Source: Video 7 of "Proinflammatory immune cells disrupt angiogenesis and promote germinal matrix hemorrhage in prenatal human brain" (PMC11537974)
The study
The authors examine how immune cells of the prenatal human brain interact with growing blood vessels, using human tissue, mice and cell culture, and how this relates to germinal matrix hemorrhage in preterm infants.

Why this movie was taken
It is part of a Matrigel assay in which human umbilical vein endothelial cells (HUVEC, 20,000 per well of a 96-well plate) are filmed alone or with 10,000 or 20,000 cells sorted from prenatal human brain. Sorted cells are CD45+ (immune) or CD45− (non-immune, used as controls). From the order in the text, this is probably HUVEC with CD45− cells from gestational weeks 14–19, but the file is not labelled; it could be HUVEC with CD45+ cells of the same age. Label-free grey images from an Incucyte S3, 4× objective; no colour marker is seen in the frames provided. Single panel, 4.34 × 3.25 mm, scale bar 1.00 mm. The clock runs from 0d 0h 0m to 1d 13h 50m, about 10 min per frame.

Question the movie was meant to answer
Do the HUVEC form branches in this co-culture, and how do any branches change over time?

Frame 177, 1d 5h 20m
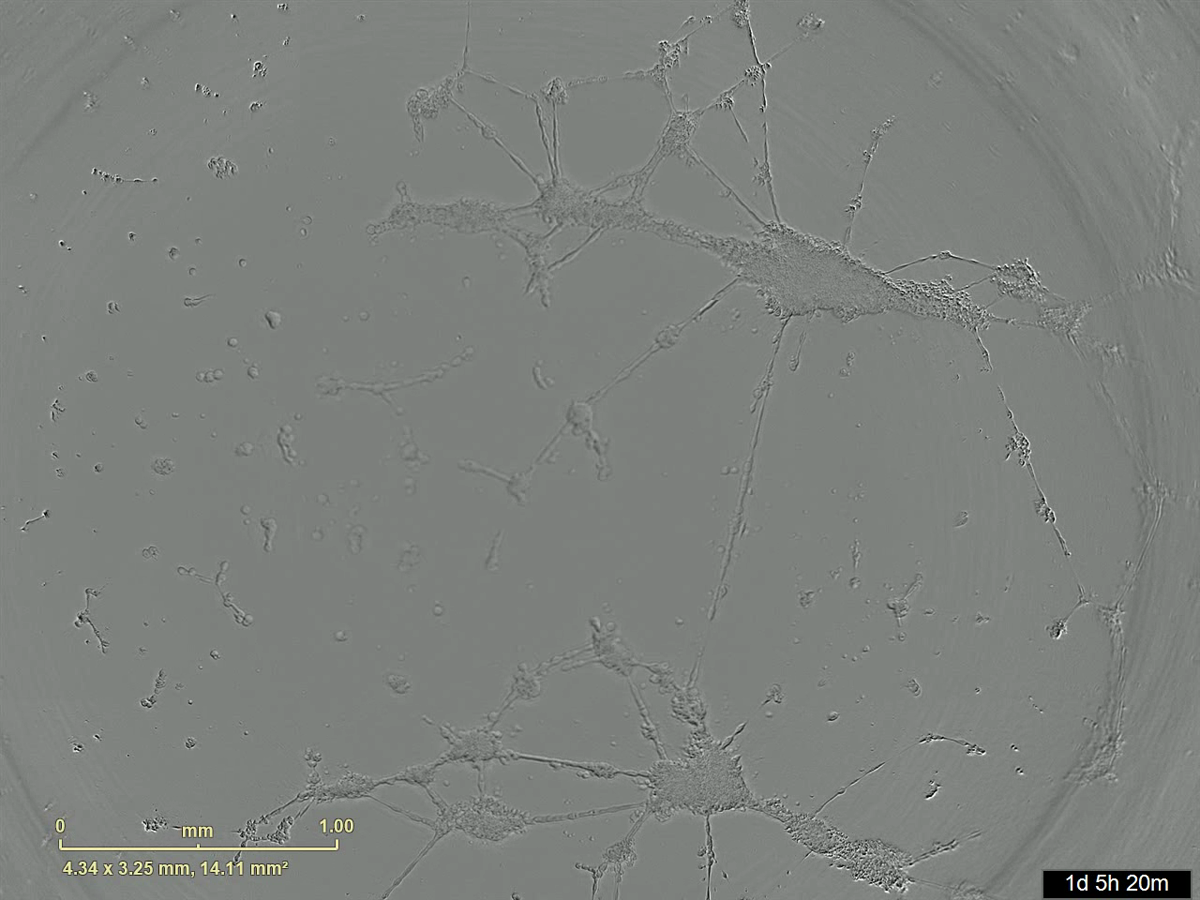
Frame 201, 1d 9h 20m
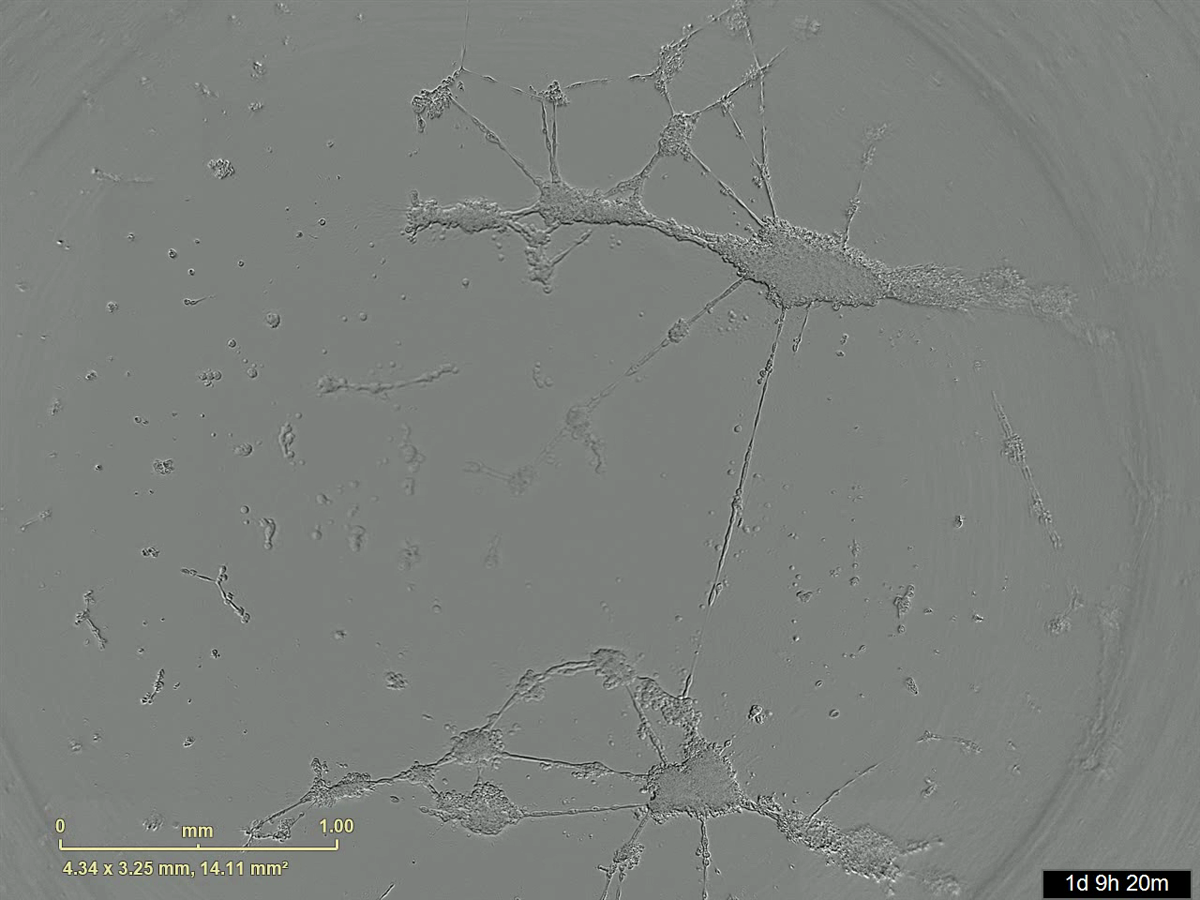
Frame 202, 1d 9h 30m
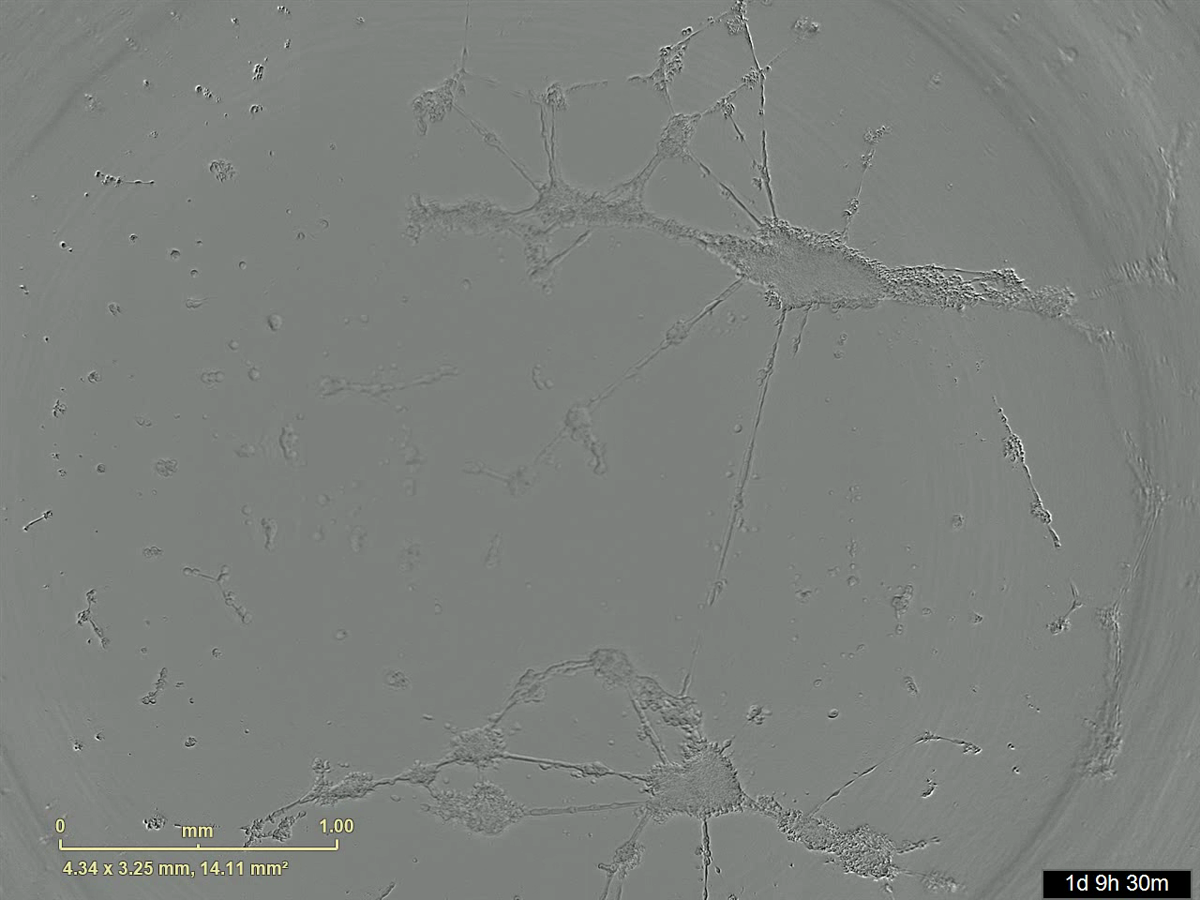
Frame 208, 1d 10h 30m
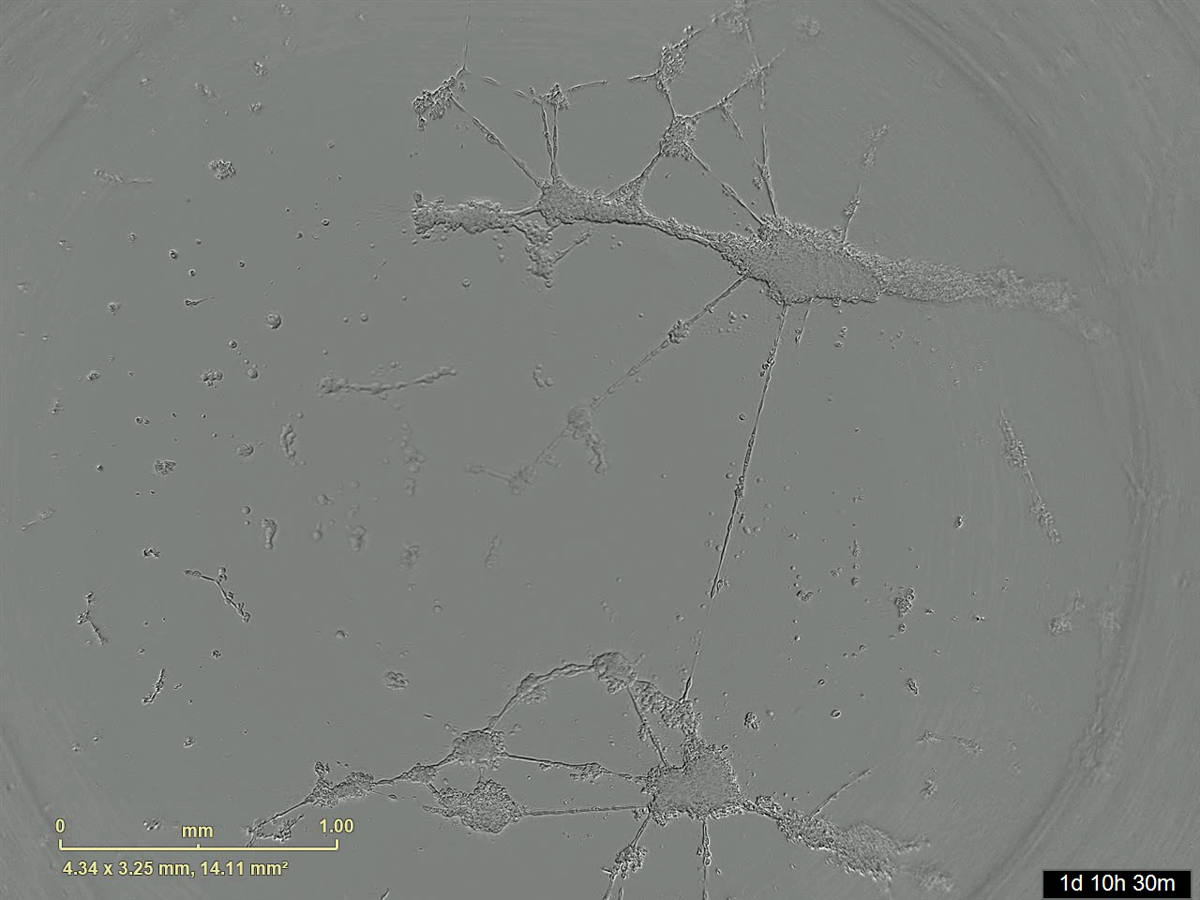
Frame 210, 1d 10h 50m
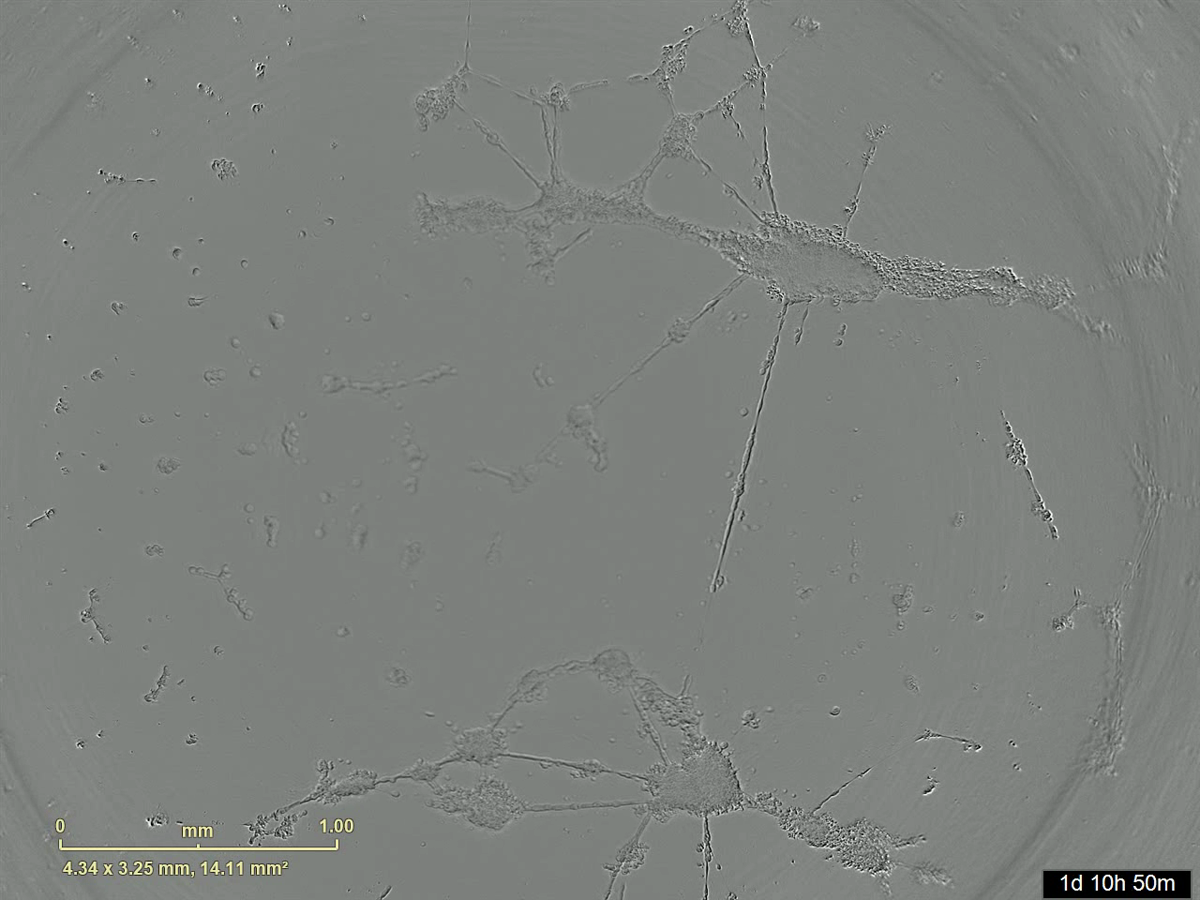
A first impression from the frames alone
Endothelial cord stays loaded on a barely resolved thread for about 10 h, then recoils about 0.4 mm in one 10 min step. By 1d 2h the cells of the bridge end at a blunt tip, and only a fine straight thread continues toward the lower stub. The tip stays in place until 1d 12h 10m, then jumps about 0.4 mm by 1d 12h 20m and creeps about 0.2 mm more by the end (seen, from the notes). Fast-then-slow shortening is the signature of stored elastic tension followed by active or viscous contraction (established mechanics). Inference: a strand with almost no visible cell body carried much of the load, so a cord that looks broken may still be mechanically connected. The thread could be a drawn-out cell process, a retraction fibre or a bundled matrix strand. If matrix, cells could leave a branch while its mechanical link survives.

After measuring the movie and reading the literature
A fine thread tethers a nearly broken cord
In one filmed well, one cord of vessel-forming cells that looked almost cut through stayed straight for about ten hours, with a barely visible thread seen across the gap for most of that time, then sprang back about 0.4 mm within ten minutes while the stub on the other side bent in the same frame.

This rests on one recoil of one cord in one well. The decisive tests (cutting the thread, blocking contraction, labelling membrane and matrix, filming every few seconds) cannot be run on this file, and one test went against the reading: the upper third of the thread is not resolved in any of the 8 frames before the jump.

Endothelial cells on Matrigel pull themselves into cords and slowly lose them. Here one long cord linked an upper cell mass to a lower network. By about 26 h its lowest part had thinned until the cellular portion ended in a blunt tip. A fine straight line crossed the gap in averages of frames 155-210. In the emptiest third of the gap it exceeded every control line in 6 of 11 frames from 200 to 210; visibility varies with focus. The thread is real, but last seen whole at 1d 10h 50m.

The tip crept about 0.13 mm over 10 h, then moved about 396 um between 1d 12h 10m and 12h 20m, and about 204 um more in the next 90 min. Five debris landmarks beside the path moved only 2-3 px, so the gel did not slip.

The strongest clue was not in the original note: the little spike on the far stub, straight before, was hooked in the same frame as the jump. Its frame-to-frame similarity fell from 0.72-0.94 to 0.33, though it dipped again to 0.50 later and a nearby control also dips at other frames. The recoiled end was wavy. Change on both sides at once fits failure of a shared, loaded link better than the tip simply letting go of the gel. Load and stored tension remain inferred; the step gives only a minimum speed.

What the thread was made of is untested. A drawn-out cell is favoured because the cord thinned progressively, as another did in Video 5 without recoiling. A matrix bundle remains possible, since HUVEC permanently reorganise Matrigel. Recoil is not general: in Video 4 a segment parted at both ends stayed in place, and 0 of 3 other movies showed a large recoil, in a search weakened by focus jumps.

The source paper's two figures of this assay give stills and branch lengths at fixed times, not the event. That apparent branch breaks can be thin stretched cells is known, and that such networks carry force is known. What is left is one natural event suggesting that a seemingly broken branch was still mechanically joined: a new case of a known kind.

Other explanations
1) Load-bearing thread made of bundled Matrigel or basement membrane (about 25%). For: HUVEC permanently reorganise Matrigel; a kinked remnant lies at the lower stub to about frame 226. Against: here and in Video 5 the thread forms as a cellular cord thins. No label.
2) Tip held mainly by adhesion to the gel and released by detachment, the thread already slack or broken (about 20%). For: Video 4 segment parted at both ends stays put; upper thread unseen in 8 of 8 frames before the jump. Against: far stub hooks in the same frame.
3) Active rounding or contraction of cord cells: likely contributor to the slow phase, sole cause about 4%. Against: speed and two-sided change.
4) Gel slip, stage shift or splice (about 1%): excluded by debris and clock.

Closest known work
Nearest, opened by passages: PMC12074657, endothelial network time-lapse and models; 'breaks in EC branches where thin stretched-out ECs are misinterpreted as background during segmentation'. Same: an apparent gap can be a thin stretched cell. Different: a segmentation matter, no recoil in the passages read.
PMC6327038, opened by passages: HUVEC on Matrigel and synthetic fibres; actomyosin force reorganises matrix permanently, aligned fibres span up to 300 um and force propagates. Same: strands and tension between cells. Different: network formation; no spontaneous snap in the passages read.
Left as new: one natural breakage suggesting that an apparently parted branch was still mechanically joined.
Opened without a relevant passage: PMC9600603, PMC12524158. Opening text only: PMC10797481 (force transmission through matrix), PMC4401640 and PMC3795766 (vessel pruning and detachment in vivo), PMC10366990 (laser-cut recoil as a tension test).

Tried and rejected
Gel slip or stage shift and missing time: rejected. Whole-gap contrast as a test of thread loss: uninformative, unchanged after the jump. Contrast of averaged frames 211-218 was 1.24, inside the controls. Strain per segment across the jump: template correlations 0.34-0.47, too weak. Single exponential for the slow phase: loose (tau about 68 min, rms 8 um). Automatic snap search: it found frame 219 here, but listed 5 other elongated events in this movie and 30, 90 and 64 in Videos 4-6. The Video 6 candidates viewed (frames 95, 117) were focus changes; in Video 5 around frame 101 focus also changed and no snap was seen. The rest were not checked one by one, so absence elsewhere is not evidence.

